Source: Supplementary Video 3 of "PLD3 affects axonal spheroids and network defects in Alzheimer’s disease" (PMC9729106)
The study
The authors use 5xFAD mice, which develop amyloid plaques, and image structure, calcium and voltage in living brain to study swellings on axons near plaques and how neural circuits work. In some mice they alter the gene Pld3 in neurons.

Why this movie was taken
It is an example of the recordings used to measure spontaneous activity of cortical neurons. It shows the somatosensory cortex (layer 2/3 according to the text) of an awake, resting 9-month-old 5xFAD mouse, seen by two-photon microscopy through a cranial window. Neurons carry the virally delivered calcium sensor GCaMP6f (greyscale, brighter when calcium rises). Single panel; no stimulus is described. The caption does not say whether this mouse had a Pld3 or a control guide RNA. The printed clock runs from 0.00 to 29.90 s over 300 frames, about 0.1 s per frame; the caption gives 20 Hz acquisition. No scale bar is shown.

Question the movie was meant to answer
How does the calcium signal of individual neurons behave over time, and how does it compare between neurons across the field?

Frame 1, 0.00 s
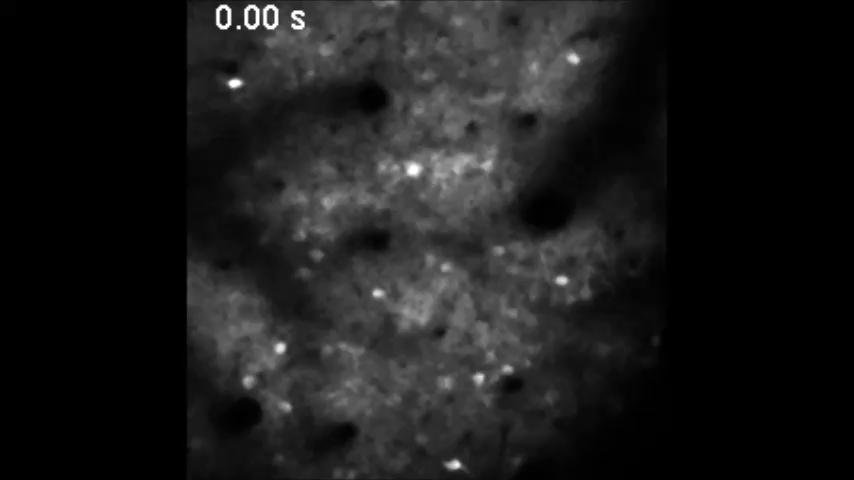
Layer 2/3 of the somatosensory cortex is a dense network of excitatory pyramidal cells and local inhibitory interneurons, which in an awake, resting mouse keeps firing without a stimulus. Each action potential opens voltage-gated calcium channels; calcium enters, binds GCaMP6f and brightens the cell within tens of milliseconds, then pumps and buffers clear it over some hundreds of milliseconds. The recording therefore follows spiking indirectly, smoothing bursts into single transients. In 5xFAD cortex, amyloid plaques surround themselves with swollen axons, which could disturb conduction and so the timing of activity among neurons; the recording asks how each cell fires and whether cells fire together.

At this moment a dozen or so compact cell bodies stand out strongly, scattered among many dimmer ones, while the mesh of dendrites and axons between them gives a diffuse, patchy glow. The bright cells may be firing, but they could equally hold high resting calcium or simply express more sensor; one frame cannot separate these, and only a rise and fall will. Blood vessels probably form the sharp dark holes and broad dark bands, since blood lacks sensor and vessels above shade the tissue. Plaques carry no label here, so distance from them cannot be judged.

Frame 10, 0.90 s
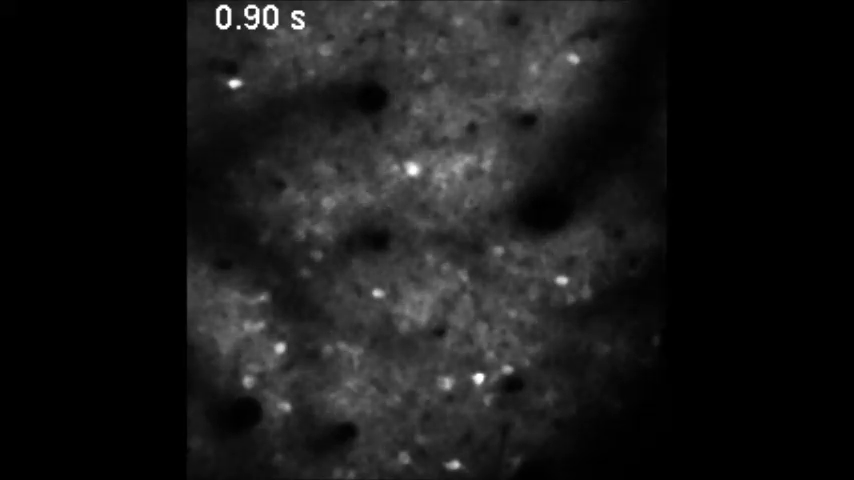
Different neurons are now rising and falling at different times, so their spontaneous firing is not in step over this second. The strongest change is beside the lower-right vessel: two neighbouring cell bodies brighten within about half a second, the one nearer the vessel reaching intense brightness and holding it, the other already dimming again by 0.9 s, as after a shorter burst. Meanwhile a cell body near the middle of the network, bright at the start, fades over a few tenths of a second, which fits calcium that entered before the recording being pumped out. A small spot close beside it brightens as it fades, and a cell body near the bottom edge lights up gradually.

The neuropil dims by about 9% over nearly the whole field, most obviously in the glowing band beside the brightest central cell, probably as activity shared by many dendrites and axons ebbs. In the lower-left patch, short bright segments appear midway and persist, perhaps active dendrites or axons.

The other bright cells mostly decline slowly rather than stay steady, including the central cell and those at the upper left and upper right, so at least part of their initial brightness was calcium left from earlier firing.

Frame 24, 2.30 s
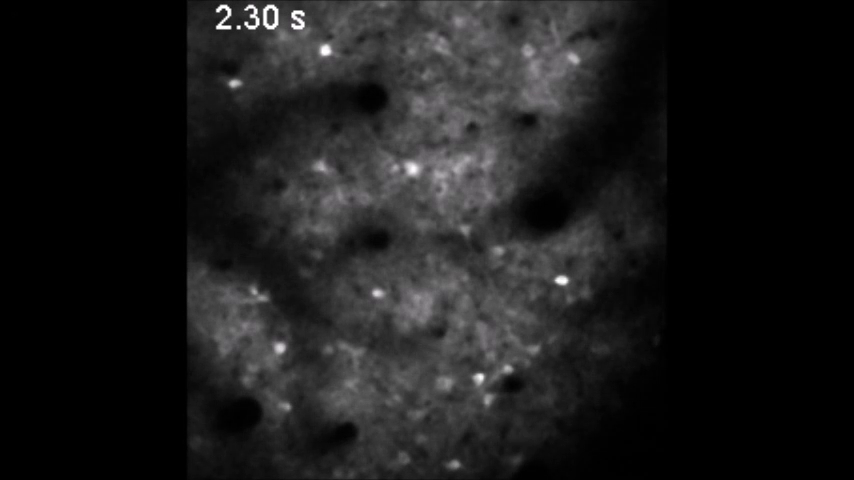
Many neurons and the surrounding neuropil now become active together, the first shared rise of the recording. Neuropil is dimmest near 1.4 s, then brightens across the whole field from about 1.7 s, by roughly a fifth around the central neuron and at the upper right. Common input to many dendrites and axons is the likeliest source.

Single cells join at different times. The bright cell right of centre strengthens first, from about 1.5 s. A cell body near the top left stays dim until about 1.8 s, then brightens sharply by 2.1 s and is still bright at 2.3 s, which fits a spike burst loading it with calcium. A small triangular profile, probably a pyramidal cell, emerges below centre, and a cell left of the central neuron starts to rise at the end. The cell at the bottom edge that lit up before now fades, as expected when calcium is cleared.

Nearly all abrupt onsets here take about half a second, because the recording appears to be averaged over roughly 0.8 s; onset steepness therefore cannot separate one brief burst from several spikes.

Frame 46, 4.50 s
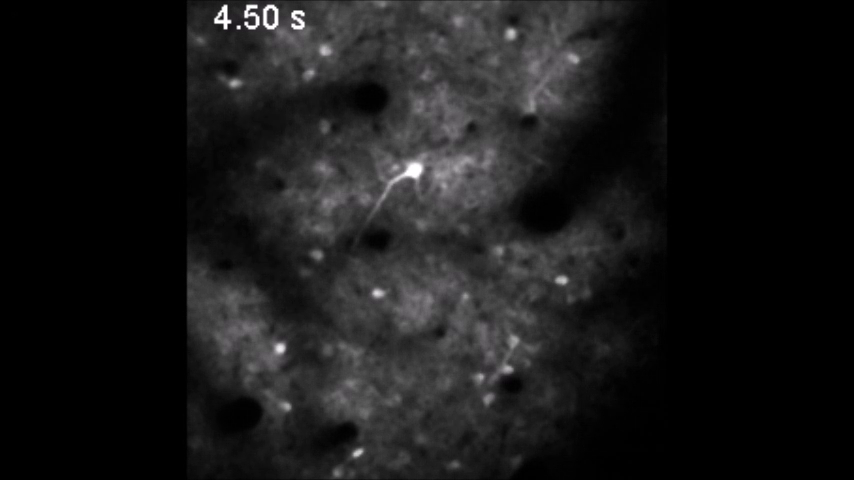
As the shared neuropil rise crests near 2.7 s and ebbs, individual neurons carry the activity on, most strongly a pyramidal-like neuron near the centre. Its cell body was already bright, a process shows faintly at 3.0 s, and by 3.4 s the soma and a long branching dendrite are strongly lit; the dendrite is brightest near 4.0-4.2 s. Probably spikes travel back into the dendrites and open their calcium channels. GCaMP6f usually decays within hundreds of milliseconds, so a dendrite lit this long suggests repeated firing; by 4.5 s its finer branches begin to dim.

A neighbour to its left behaves differently: its soma and process peak near 2.7 s, then fade from about 3 s, as after a brief burst. The top-left cell that rose earlier declines slowly. A second group of cells, at the top edge, the upper left, left of the central vessel and below centre, brightens only from about 2.9-3.5 s, after the neuropil has peaked, which fits staggered recruitment by the same input.

A profile with processes lights up above the lower-right vessel around 4.0-4.4 s, and a cell at the bottom edge joins at about 4.3 s, when the shared rise has largely passed.

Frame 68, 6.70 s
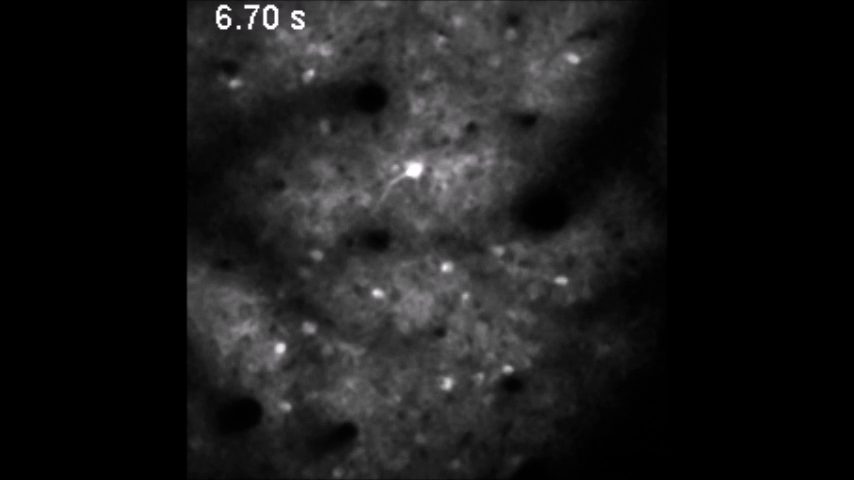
After a quieter stretch, the network becomes active together again, and several neurons and the neuropil brighten at once. Between 6.3 and 6.7 s, two cell bodies below the central neuron light up where little was visible before. A cell at the upper left and one at the upper right also strengthen, and neuropil glow rises by about 10% across much of the field. Shared input probably drives this, perhaps with a change in cortical state. The main vessels barely change, which argues against a large focal shift.

Before that, earlier events wind down. The central neuron's distal dendrite fades by 5.2 s, while its proximal dendrite and soma stay bright. Thin branches may clear calcium faster for their volume, but a weak signal also sinks into background sooner, and this soma is at the display's maximum, which would hide an early decline. The processes at upper and lower right also fade, as does the bottom-edge cell.

One cell left of the lower-right vessel fires on its own schedule, appearing near 5.2 s, peaking around 5.6–6.0 s and declining by 6.7 s, so activity combines staggered and shared events.

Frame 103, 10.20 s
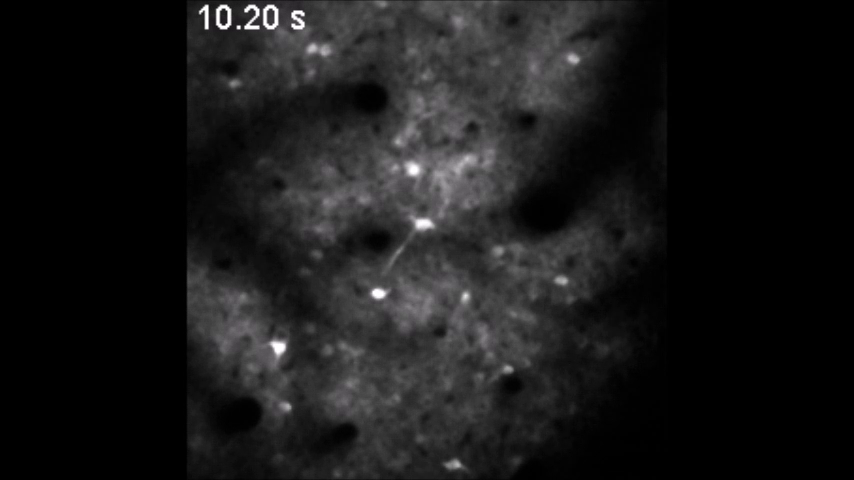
The shared surge breaks up, a second one follows about two seconds later, and between and after them separate neurons take turns firing. The two cells below the central neuron that joined the first surge fade by about 8.4 s. A small triangular cell just above the central neuron lights up briefly, peaking near 7.3-7.5 s. The central neuron's dendrite is still lit at 7.3 s, then sinks away by about 9 s.

Neuropil dims until about 7.5 s, then rises again across the field to a peak near 8.7 s, by about 10%. With it a neuron farther below strengthens sharply and shows a short process, a dendrite-like streak beside it brightens, though whether it belongs to that cell is unclear, and a cell above the lower-right vessel peaks near 8.7 s. A top-left cell follows near 9.2 s, then the triangular lower-left cell and a bottom-edge cell by 9.6 s. The central neuron does not re-engage, so common input recruits different subsets each time.

As this rise ebbs, a neuron between the central and lower cells, only weakly lit before, has a strongly lit soma and long dendrite by 10.2 s, which fits a spike burst spreading into the dendrite. This sequence does not show that one cell drives the next.

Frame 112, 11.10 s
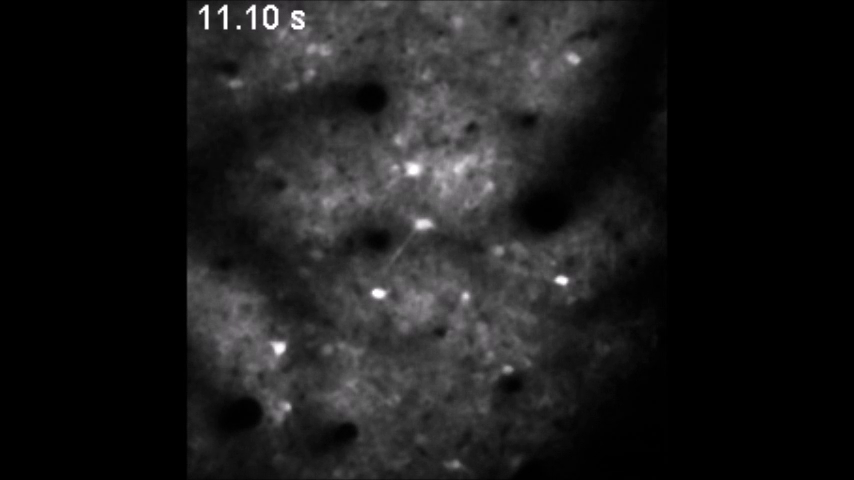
The network moves from cells firing in turn to a new shared rise, carried mainly by the neuropil. From about 10.8 s, and most clearly at 11.0-11.1 s, the glow strengthens around and left of the central neuron and in the lower-left patch. Many dendrites and axons are probably receiving common input, as in the surge near 6.5 s, though fewer cell bodies join so far. A neuron at the right, between the two large vessel profiles, brightens sharply over the same few tenths of a second, which fits a fresh burst. Small profiles at the upper left also emerge, more weakly.

Cells that fired earlier are meanwhile clearing calcium. The neuron that lit up abruptly by 10.2 s holds its long process for about half a second; the process then thins and dims while the soma falls less. The triangular lower-left cell and the bottom-edge cell decline too. Since these cells fade as the neuropil brightens, a uniform change in brightness cannot explain the rise.

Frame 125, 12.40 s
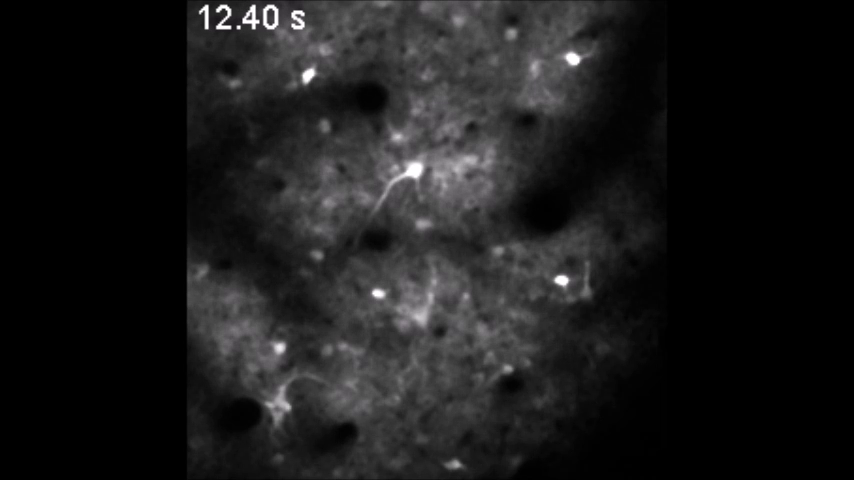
The shared neuropil rise now gives way to strong firing in a subset of neurons. The neuropil is brightest near 11.5 s and then dims, while several somata and dendrites peak around 11.8-12.1 s. Common input may bring these cells to threshold, with calcium from their own spikes peaking about half a second later.

The central neuron climbs over about half a second, lighting its long dendrite and a short second process. An onset this long is no longer than the averaging in the recording produces, but the signal is largely held to 12.4 s, which suggests firing went on beyond a single brief burst. The same dendrite lit up by 3.4 s, so this cell responds repeatedly. Cells at the upper left, at the upper right and beside the lower-left vessel join by 11.8 s, as does a small cell just above the central neuron.

Recruitment is still staggered: a process beside the bright right-hand cell emerges around 12.0 s, and a pyramidal-like cell below centre lights its soma and dendrite only by 12.4 s. The neuron that burst by 10.2 s keeps fading, so the rise does not re-engage every cell.

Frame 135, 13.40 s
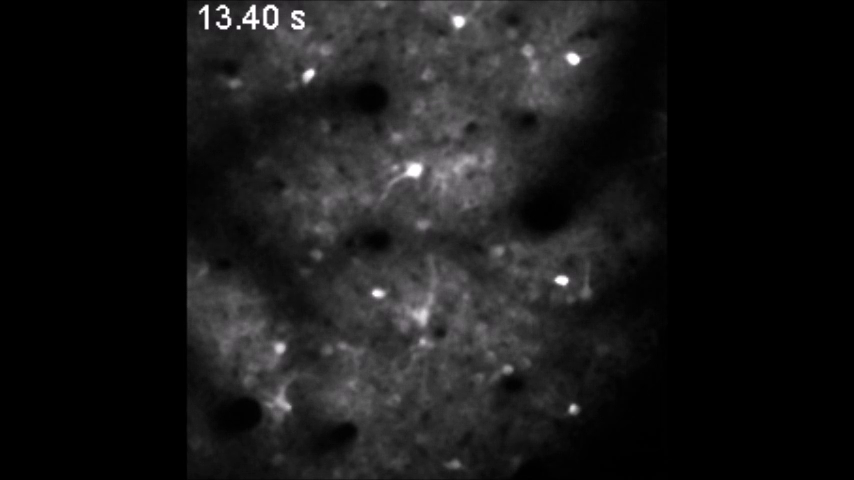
The shared event is now winding down cell by cell, while a few late neurons begin their own transients. The pyramidal-like cell below centre keeps loading calcium until about 12.7-12.9 s; its dendrite then dims ahead of the soma. Just beneath it, fine branches brighten by 12.6-12.7 s, while a small body at their junction peaks later, near 13.0 s, as the branches fade. If they belong to one small neuron, its thin dendrites probably gain and lose calcium faster than its soma. They could instead be basal dendrites of the cell above.

Two compact cells rise as others decline: one toward the lower right, almost invisible at 12.4 s, climbs from about 12.8 s, and one at the top edge strengthens after about 12.9 s. Either a brief burst or several spikes could produce such onsets, given the averaging in the recording. Meanwhile the central neuron's distal dendrite and second process fade, as does the arching process of the cell beside the lower-left vessel, probably because firing has slowed and calcium is being cleared.

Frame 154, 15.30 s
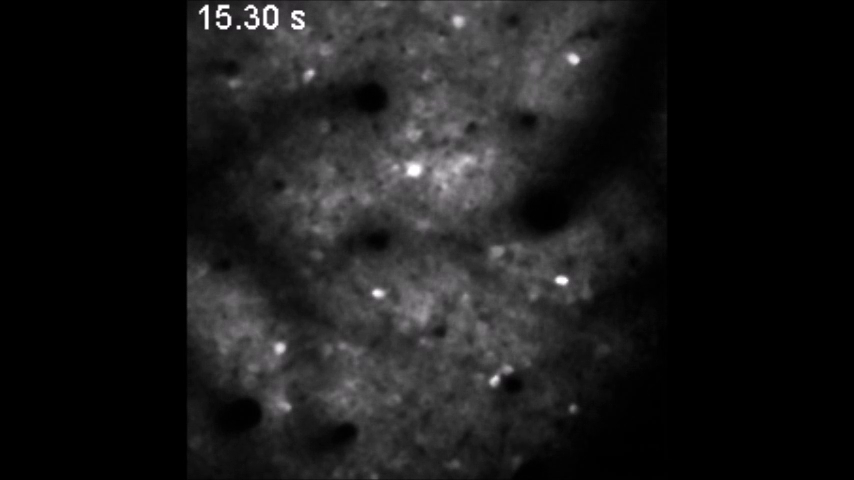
The network settles into a quieter phase as most neurons recruited by the shared event clear their calcium. The central neuron's dendrite thins and is lost by about 14.7 s while its soma stays bright. The pyramidal-like cell below centre and the cell beside the lower-left vessel sink almost into the neuropil. The two late compact cells, at the top edge and lower right, also dim over one to two seconds. That is slow for GCaMP6f after a brief burst, so heavy calcium loads or tapering firing probably prolong the decay.

One small cell body beside the lower-right vessel breaks the pattern: barely visible at 14.0 s, it rises by 14.4 s, peaks near 14.7–15.0 s and then begins to fade, as after a separate spike burst. Its neighbour changes much less, so proximity does not ensure shared firing.

By 15.3 s the neuropil brightens modestly around and above the central neuron as many somata keep dimming, perhaps the start of another shared input.

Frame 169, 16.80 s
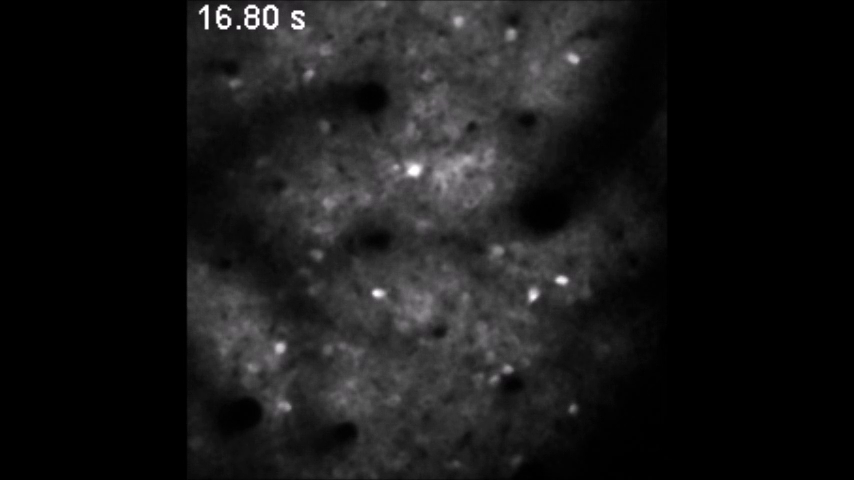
The modest neuropil rise at 15.3 s does develop into another shared event, shorter and with fewer strongly responding cells than the one near 11-12 s. Neuropil around the central neuron is brightest near 15.6 s, then dims across much of the field, while neurons join at different times. A cell above the central neuron leads, lighting its soma and a process by 15.6 s and fading by 16.3 s, as after a brief burst. The central neuron's process returns from 15.6 s, is clearest near 16.0 s and is almost lost by 16.8 s, although its soma stays bright.

The strongest new recruit, beside the bright right-hand cell, climbs from near background at 15.3 s to a peak around 16.0-16.3 s; its bright neighbour only declines slowly. A top-edge cell appears at 15.8 s and remains lit, while thin dendrite- or axon-like processes at the upper and lower right show briefly around 16.0-16.3 s. Meanwhile, the small cell beside the lower-right vessel keeps clearing calcium, so common input again engages only a subset.

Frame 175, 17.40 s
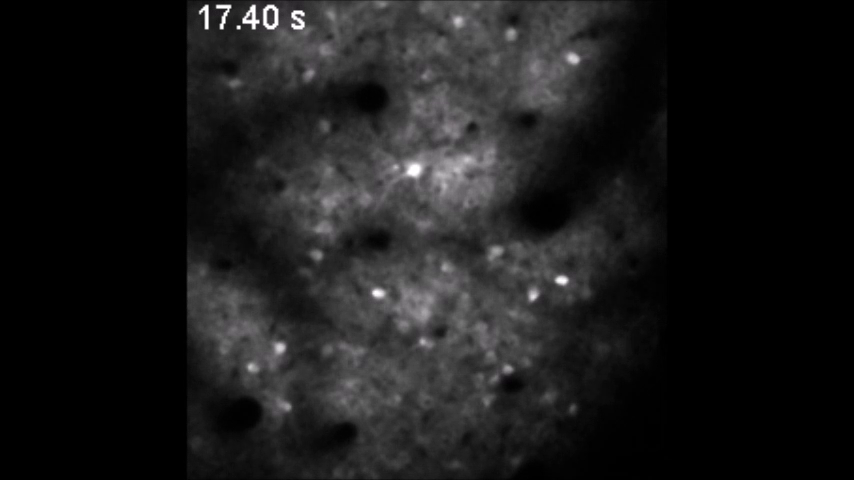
Another shared input probably reaches the network, about a second and a half after the last one peaked. Neuropil brightens around the central neuron, in the patch below it and more widely from about 17.0-17.1 s, and the central neuron's dendrite brightens with it, re-emerging by 17.2 s and clearest at 17.4 s. The same neuron also responded around the neuropil rises near 11 and 15.5 s but not the one near 8.7 s, so its firing follows some, not all, shared drive. The spacing of these rises is irregular, as expected for spontaneous activity rather than a fixed rhythm.

Recruitment is again selective. A small cell body below centre appears from about 17.1-17.2 s, another beside a small vessel at 17.3 s, and a lower-left cell strengthens gradually. Meanwhile the cell beside the bright right-hand neuron, the strongest recruit last time, keeps clearing calcium, as does the compact lower-right cell. Successive events therefore engage overlapping but different sets of neurons.

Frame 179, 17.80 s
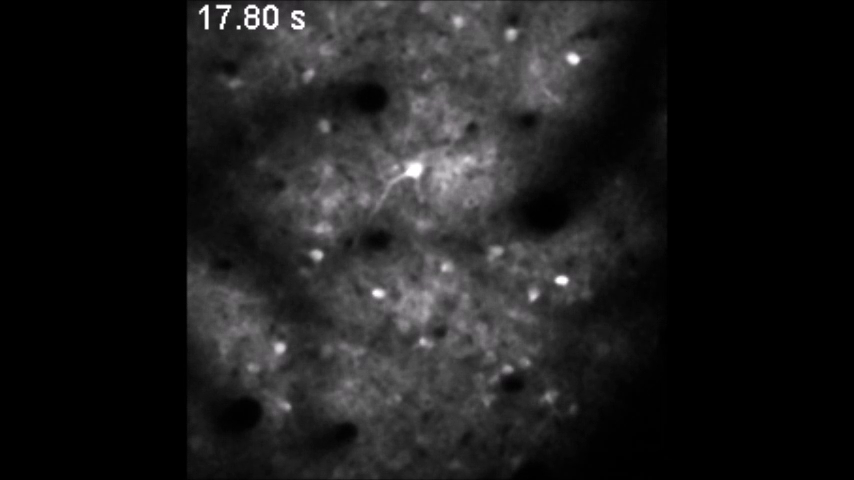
The shared input keeps growing, and the central neuron turns it into a strong calcium event of its own. Neuropil continues to brighten in all regions from 17.4 s, by about 8% at 17.8 s, and over the same time the neuron's long dendrite brightens steadily and its short second process emerges. Network drive and the cell's own spiking therefore build up together here, rather than one after the other, within the roughly 0.8 s averaging of the recording.

Other neurons join in parallel. A cell left of the central vessel and a small one below centre strengthen, the upper-right cell brightens again, a thin process shows near it, and a cell with short branches lights up beyond the lower-right vessel. One lower-left cell and the partner of the bright right-hand cell keep fading, so the brightening is not uniform.

A faint ring-shaped cell body right of the central neuron fits GCaMP6f kept out of the nucleus. Some steadily bright, evenly filled cells may have sensor in the nucleus too, which in other work accompanies weaker responses and abnormal spontaneous activity [PMC9699699]; resolution here leaves this uncertain.

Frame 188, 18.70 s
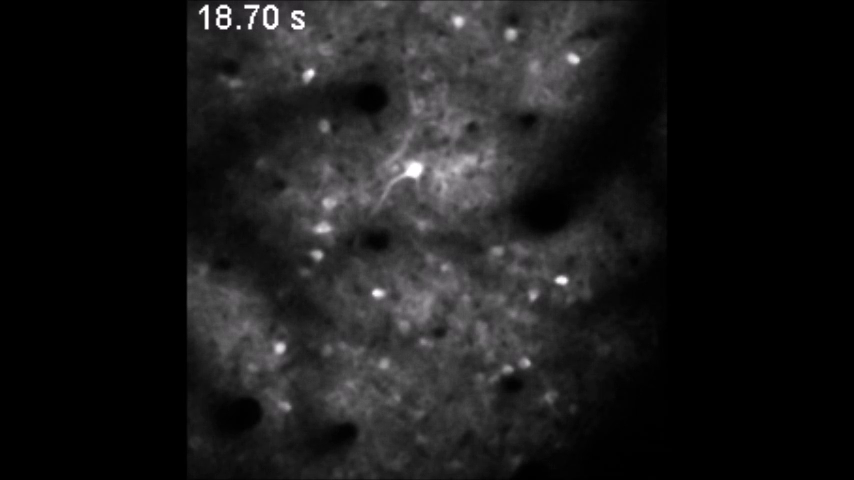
The shared event crests near 18.0 s and then ebbs, and activity passes to another scattered set of neurons. Neuropil dims across most of the field, and the central neuron's event crests around 18.0-18.2 s. Its dendrite and short second process then fade slowly while the soma stays bright, probably because firing is tapering and pumps are starting to outpace calcium entry.

Late recruits rise against this falling background. The upper-left cell and one beside the lower-right vessel strengthen by about 18.2 s and stay lit, while the cell left of the central vessel peaks near 18.1 s and begins to fade. A second cell just above it and a small one in the lower field also emerge, which fits fresh bursts in individual cells.

By 18.6-18.7 s, dendrite-like processes light up just above the central neuron, perhaps from the cell there that responded near 15.6 s. Meanwhile, the two small cells below centre and the branched cell beyond the lower-right vessel clear calcium. With the vessels steady, these opposite changes argue against a focal shift.

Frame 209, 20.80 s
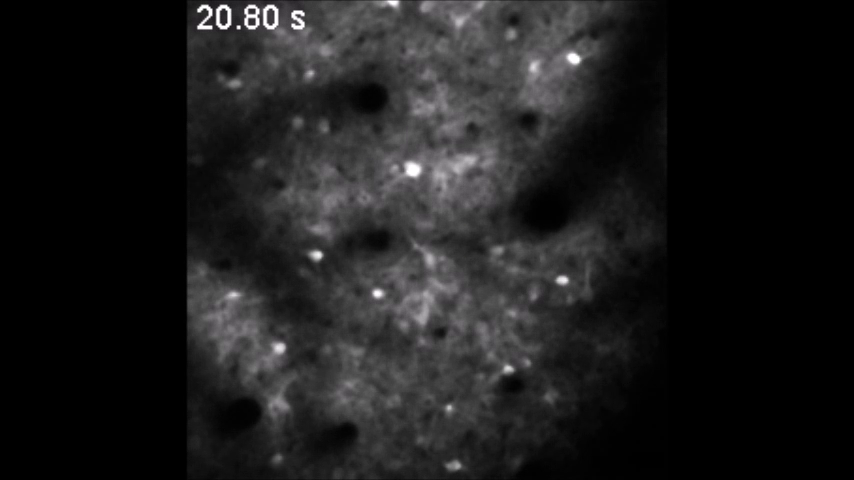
The network hands activity from the central neuron's neighbourhood to cells farther away. The central neuron's dendrite fades after 19.0 s and is nearly lost by 20.8 s, and the processes just above it sink away by about 19.8 s, so calcium clearance probably now outpaces entry there.

Meanwhile neuropil rises again in two steps, strongest by 20.8 s at the upper left, upper right and lower left, while the patch right of the central neuron falls. Below centre, a spindle-shaped cell with a process toward the central vessel builds up from about 19.8 s, and the pyramidal-like cell beneath it, probably the one that fired near 12.4 s, brightens modestly. The upper-right cell reloads to intense brightness by 20.3 s, and the cell left of the central vessel peaks near 20.2 s. A bottom-edge cell joins by 20.1 s. By 20.8 s a lower-left cell, the branched cell beside the lower-left vessel and a top-edge cell with processes are also lit.

The central neuron does not re-engage, so the shared drive is broad but spares its immediate surroundings. Of the pair beside the lower-right vessel, one cell brightens while the other dims, so close neighbours again fire independently.

